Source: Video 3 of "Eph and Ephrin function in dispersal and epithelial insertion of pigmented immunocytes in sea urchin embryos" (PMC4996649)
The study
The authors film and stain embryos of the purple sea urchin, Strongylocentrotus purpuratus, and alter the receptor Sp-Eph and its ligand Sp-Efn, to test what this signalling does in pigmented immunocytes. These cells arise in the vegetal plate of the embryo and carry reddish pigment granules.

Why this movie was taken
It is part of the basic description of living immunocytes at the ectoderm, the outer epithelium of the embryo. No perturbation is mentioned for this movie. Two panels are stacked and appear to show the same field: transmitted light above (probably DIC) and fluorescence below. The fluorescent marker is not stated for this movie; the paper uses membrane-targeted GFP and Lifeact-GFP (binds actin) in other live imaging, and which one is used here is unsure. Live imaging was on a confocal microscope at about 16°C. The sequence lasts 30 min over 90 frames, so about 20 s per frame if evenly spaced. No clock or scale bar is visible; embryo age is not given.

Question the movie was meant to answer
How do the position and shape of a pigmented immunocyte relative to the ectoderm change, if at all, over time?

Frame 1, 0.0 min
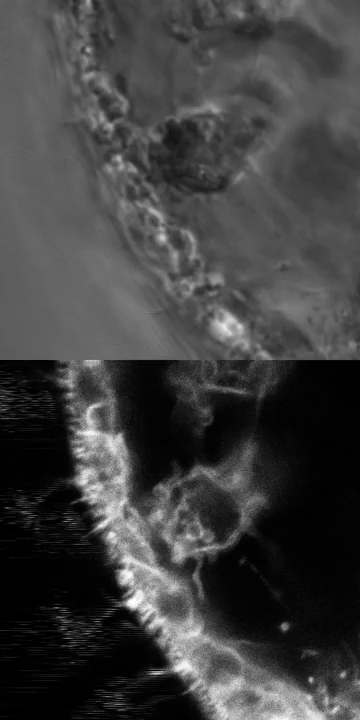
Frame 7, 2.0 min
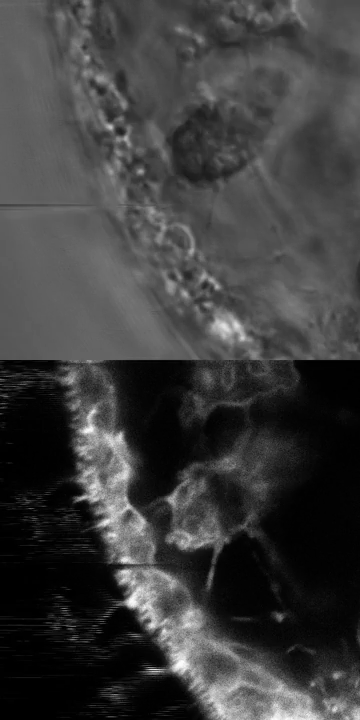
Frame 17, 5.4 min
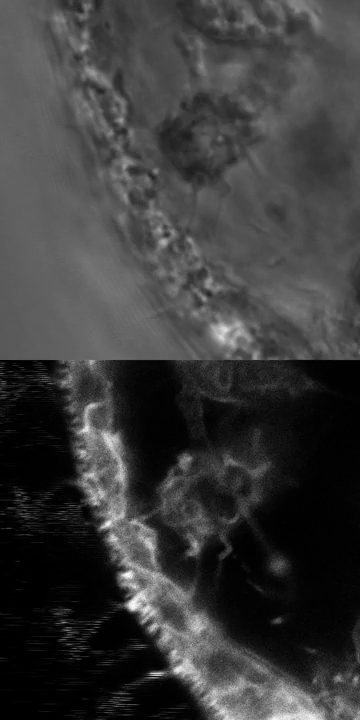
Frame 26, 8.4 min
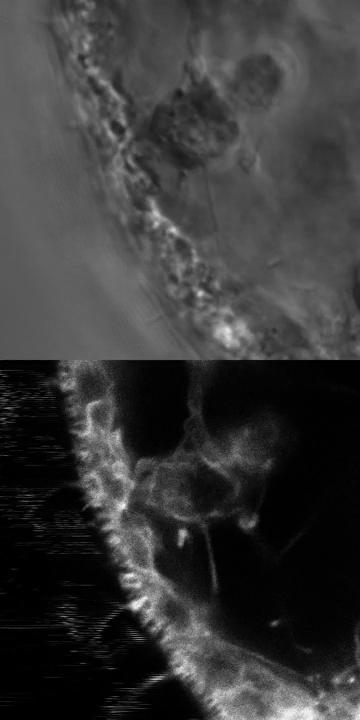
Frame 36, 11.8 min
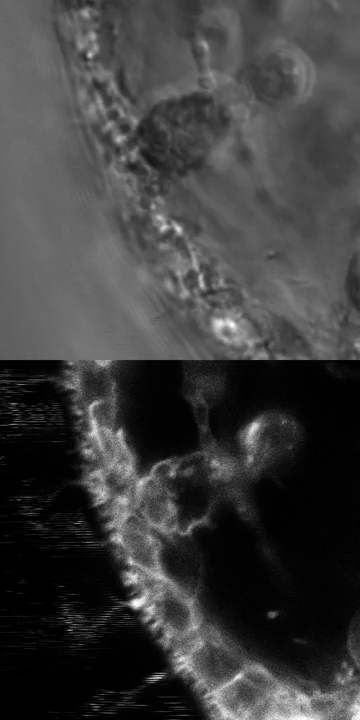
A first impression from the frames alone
Immunocyte lets go of the ectoderm, then returns to nearly the same ectodermal corner along its own tether path. Seen: the broad contact reduces to a strand at 1.7-2.0 min that ends near the junction between two ectoderm cells. The body is farthest away at about 3 min with a fine process still pointing at that junction. A strand reaches it again at 5.4 min, and a blunt lobe then a broad contact follow by 6.7-8.4 min. Inference: the immunocyte may keep a positional memory, either as an adhesive patch or fibre left behind or as a preferred site at the cell border, so retreat need not mean loss of interest. The background does not explain why the return site should match. It could also be simply the nearest point of the epithelium.

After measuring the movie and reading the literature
Immune cell backs off ectoderm, then re-contacts nearby
In the one event filmed, a sea urchin pigmented immune cell pulled back from the outer epithelium and a thin process touched again near the same cell border, about as close as chance would give, while its new broad contact formed mostly on the neighbouring cell.

Pigmented immunocytes of the sea urchin cross the blastocoel and insert between ectoderm cells. The first reader saw one leave the ectoderm and come back to the same corner between two cells, and asked whether it remembers a place. There is one such event in this movie, and none of the five other movies opened can test it.

Two results count against a remembered place. First, the strand's landing is not closer than chance would allow: aim before retreat and later re-contact differ by 7.6 px, and random landing on the facing ectoderm does as well with probability 0.13-0.25. Second, the broad contact moves. Its centre was at 80-90 px along the ectoderm edge before retreat, where the corner is 62, and at 51 falling to 30 in frames 21-26, on the upper neighbouring cell.

What is seen is still a real retreat. Bright bridges fill the gap in frames 1-6; by frames 9-13 a dark gap separates cell and ectoderm in both channels. The centroid moves from 45 to 72 px away by 3.4 min and is at 54 px by frame 20. Drift is too small to explain this. A thin process points near the corner in 7 of 8 frames from 9 to 16, and touches at 65-72 in frames 17-20. The brightest earlier bridge, at about 100, was lost and was not the return site.

Whether the cell was ever free cannot be told. No strand is resolved across the gap in frames 9 and 11-13, though the same measurement finds the visible one in 5 of 5 frames 16-20. A long lower process fades before it reaches the ectoderm in frames 9-13. Attachment in another plane would be missed.

The best explanation is ordinary probing: one protrusion stays extended, or quickly regrows, while the body rocks back. That it is a single continuous protrusion is inferred. Chance or nearest-point landing remains a live rival; the strand aims 10-25 px from the nearest point, but outlines are noisy. A preferred border or a fibre left behind is untested; no such residue is visible.

The source paper describes the movie as approach then insertion. It says immunocytes continuously extend and retract processes and proposes adhesion bonds that are made and broken. None of Figs 1-5 or Fig. 4 supplement 1 shows this event. What is left as new is a description of one retreat and re-contact, so interest is low.

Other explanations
1) Chance or nearest-point geometry. FOR: random landing on the facing arc matches within 7.6 px with P=0.13-0.25, and a scatter around the nearest point with P=0.14-0.20. AGAINST: the nearest point to the centroid is s≈79-83 in frames 11-20, and the strand aims 10-25 px from it; the outlines are noisy. Probability 0.2.
2) Preferred landing at the cell border. FOR: aim and contact within about 10 px of the corner, and later insertion between cells. AGAINST: one border, one cell; the brightest early bridge was at s≈100, and broad contact moved to s=30-51. Probability 0.1.
3) Adhesive patch or fibre left behind (memory). AGAINST: no residual patch or fibre is seen on the ectoderm in frames 9-13; the main earlier contact is not revisited first. A dim or out-of-plane one is not excluded. Probability 0.05.
4) Focus change or artefact as the whole cause. AGAINST: the gap is in both channels, sideways drift under 1 px to frame 27, DIC body area without trend though noisy (5,247-6,660 px²). Contact in another plane is not excluded. Probability 0.05.

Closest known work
PMC4996649 (opened; source and nearest): same cell type and movie; approach and insertion, continuous extension and retraction, make-and-break adhesion model. What is left as new: only the description of one retreat and re-contact with positions.
PMC9521734 (opened by keyword): echinoderm live-imaging methods; nothing on this event in the passages returned; cites Miller, Fraser and McClay 1995 on thin filopodia, not opened.
PMC4167701 (search opening only): fibroblast filopodial adhesions mature with local cycles of lamellipodium advance and retraction; similar in kind, but cultured cells on fibronectin.
PMC2910478 (search opening only): filopodia linking protrusion and contraction; general mechanism.
Seven searches returned no report of an immunocyte returning to the same epithelial border; this is a limited search.

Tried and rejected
Drift and dropped or repeated frames as the cause of the gap: rejected (frame 7 has a one-line scan glitch). Gap map close to the ectoderm: unreliable because of glow, replaced by intensity 5-10 px off the edge. DIC outlines leak along shadows (frames 9, 10, 13, 14, 24), so body-edge gaps there were discarded. My earlier reading that the lower process probably kept the cell tethered: withdrawn, because it fades before the ectoderm in frames 9-13. The chance test uses assumed arcs and a single event, so it can only fail to exclude chance. Landing positions after frame 28 were not relied on because the reference edge drifts. No scale bar: distances are px.

